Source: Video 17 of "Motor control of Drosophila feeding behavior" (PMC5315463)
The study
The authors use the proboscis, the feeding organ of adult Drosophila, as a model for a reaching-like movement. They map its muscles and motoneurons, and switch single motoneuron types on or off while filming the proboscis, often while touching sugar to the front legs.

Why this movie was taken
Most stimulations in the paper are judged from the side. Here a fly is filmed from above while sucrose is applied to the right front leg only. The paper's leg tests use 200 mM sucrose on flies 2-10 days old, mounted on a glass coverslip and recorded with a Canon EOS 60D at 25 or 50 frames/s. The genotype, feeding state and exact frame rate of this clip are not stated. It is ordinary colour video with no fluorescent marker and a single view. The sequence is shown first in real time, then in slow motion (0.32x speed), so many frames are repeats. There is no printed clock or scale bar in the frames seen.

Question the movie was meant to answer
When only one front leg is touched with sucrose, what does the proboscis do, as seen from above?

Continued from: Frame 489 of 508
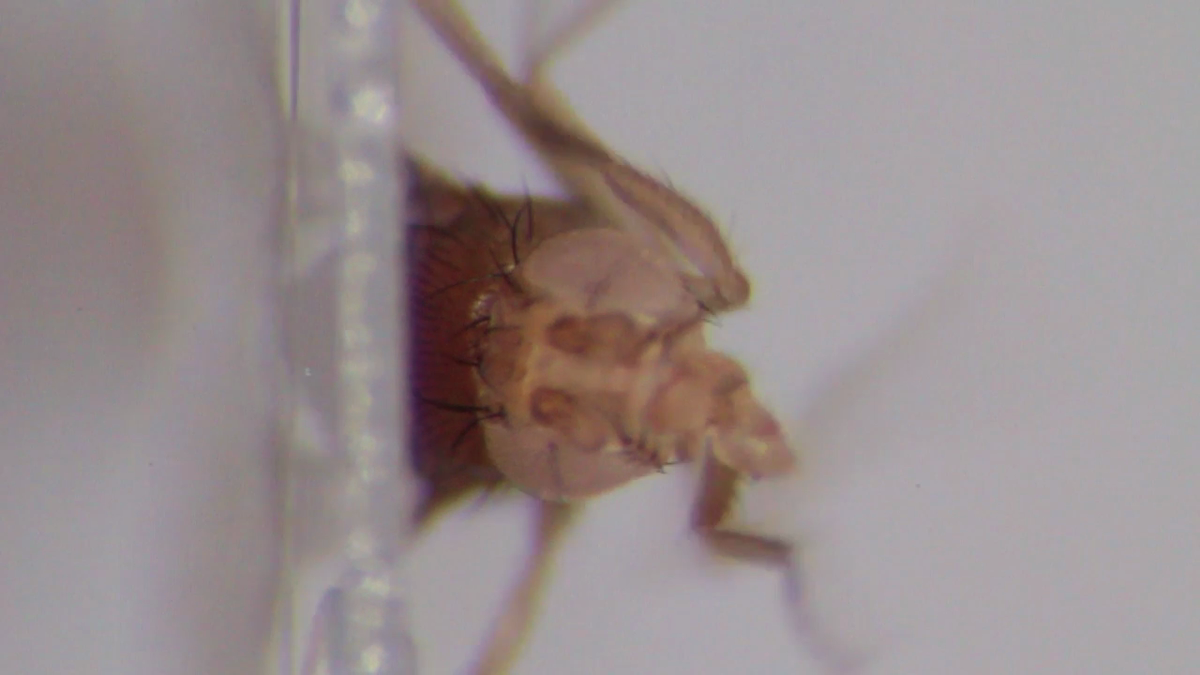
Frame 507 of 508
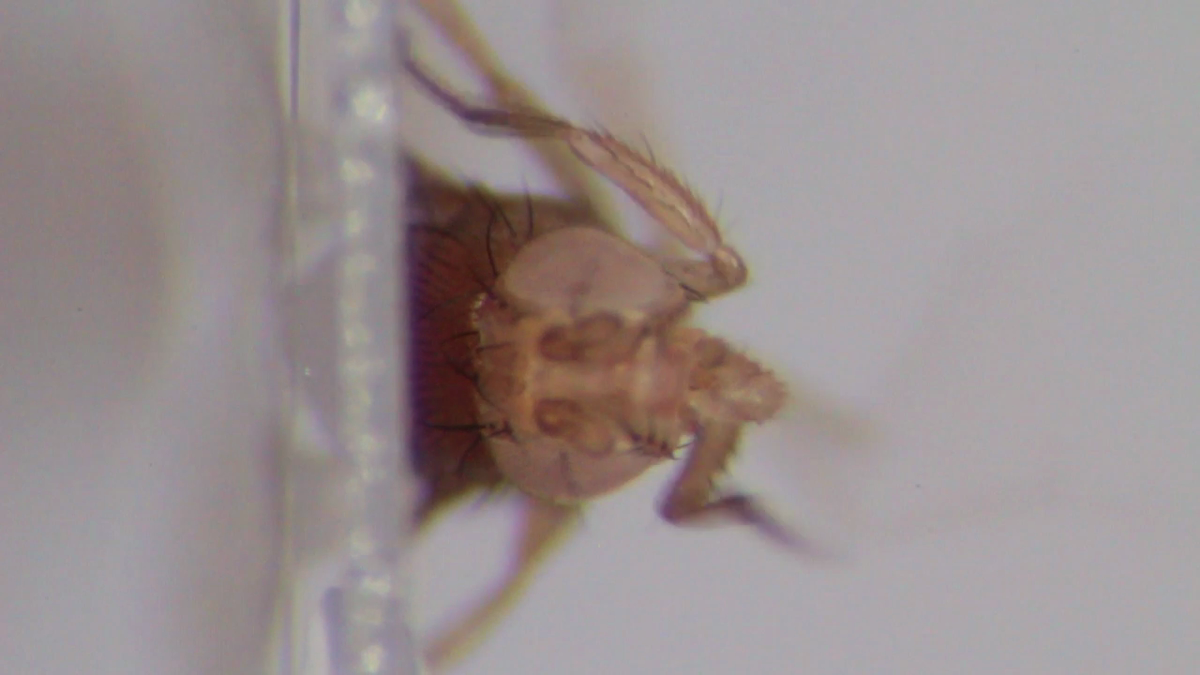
The fly's sideways reach relaxes toward straight ahead while its proboscis stays partly extended, as in the real-time view. The haustellum swings back through several small steps and ends close to the midline, though its tip barely draws in. Left–right muscle imbalance is therefore probably fading faster than extension drive. The head draws back slightly, too little to explain the change in aim.

The right foreleg remains beneath or beside the haustellum, repeatedly bending and straightening its tarsus, yet the aim keeps easing. Release from that leg, which I raised earlier, is thus a weaker explanation than falling one-sided drive or elastic recoil, though a push remains possible. The left foreleg opens its tibia and refolds as the legs behind sweep, probably searching or struggling.

No drop is present, so sugar residue or persistent central activity may sustain the extension. The replay ends before the later re-extension and retraction. Overall, this fly reaches toward the stimulated side, but one fly and a second leg near the drop limit the conclusion.

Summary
In the proboscis extension response, known from other work, leg sugar neurons send signals to the brain, where motoneurons drive rostrum lifting, haustellum extension and labellar opening. At rest this fly moves its legs freely while the proboscis stays folded (frames 1–29). The drop touches the right front tarsus, and about five frames later the rostrum begins to swing out (55); the haustellum then extends toward the fly's right (by 63). The aim eases toward the midline while extension persists (79), then returns sharply rightward (93). Until about 129 the proboscis bends and re-extends beside the drop in cycles about ten frames long, and the last bend starts before the drop leaves. Afterward the aim relaxes (137), a more forward reach follows (153), and the proboscis withdraws (161–167). After a short blank, the slow-motion replay starts at 221 and repeats only the middle of the real-time sequence: first contact (261), hold (275–339), turn (375), cycles (439–489) and relaxation (507). Muscle activity is inferred from movement. Drinking is never evident.

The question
With sucrose at the right front leg, the proboscis extends and bends toward the fly's right, about 30 degrees off the midline in the first reach and nearly 50 in the later bends. The haustellum contributes most of the angle, the rostrum less, and the head stays nearly still at first. Frames 55–63 and 79, and replay frames 261–275, show this best; 93 and 375 show the renewed turn. The aim is adjustable: it drifts to about 16 degrees during the hold and relaxes almost to the midline after the drop leaves (137, 507).

The movie answers clearly what this proboscis does, but only partly whether one front leg's taste causes the bias. There is one fly, no left-leg or water control, and a second right leg near the drop.

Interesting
1. Aim and extension separate: the haustellum drifts toward the midline while staying extended (275–339, 137). In other work the haustellum can move independently of the rostrum, with its own extensor muscle [PMC7316511]; uneven drive within a left–right pair may set the aim. The movement is clear, the cause a guess. Silencing single motoneurons on one side while filming from above would test it.

2. The proboscis turns abruptly (339–375), then cycles through labellar opening, closing and a sharp rightward bend (375–489) while both right legs seem to stay at the drop. The left front tarsus flicks about twice per cycle, including at each bend. A central search rhythm linked to the legs is possible, moderately likely. Drop movement could also drive it; holding the drop still, or activating one leg's sugar neurons with steady light, would separate these.

3. The proboscis extends again without a drop, before the right tarsus straightens to lie beside the labella (137–153). That tarsus was visibly wetted earlier (61–63), so sugar residue is plausible, as is lasting central activity; the extension is clear, tarsus tasting uncertain. Rinsing the tarsus after contact, or ending optogenetic sugar input abruptly, would distinguish them.

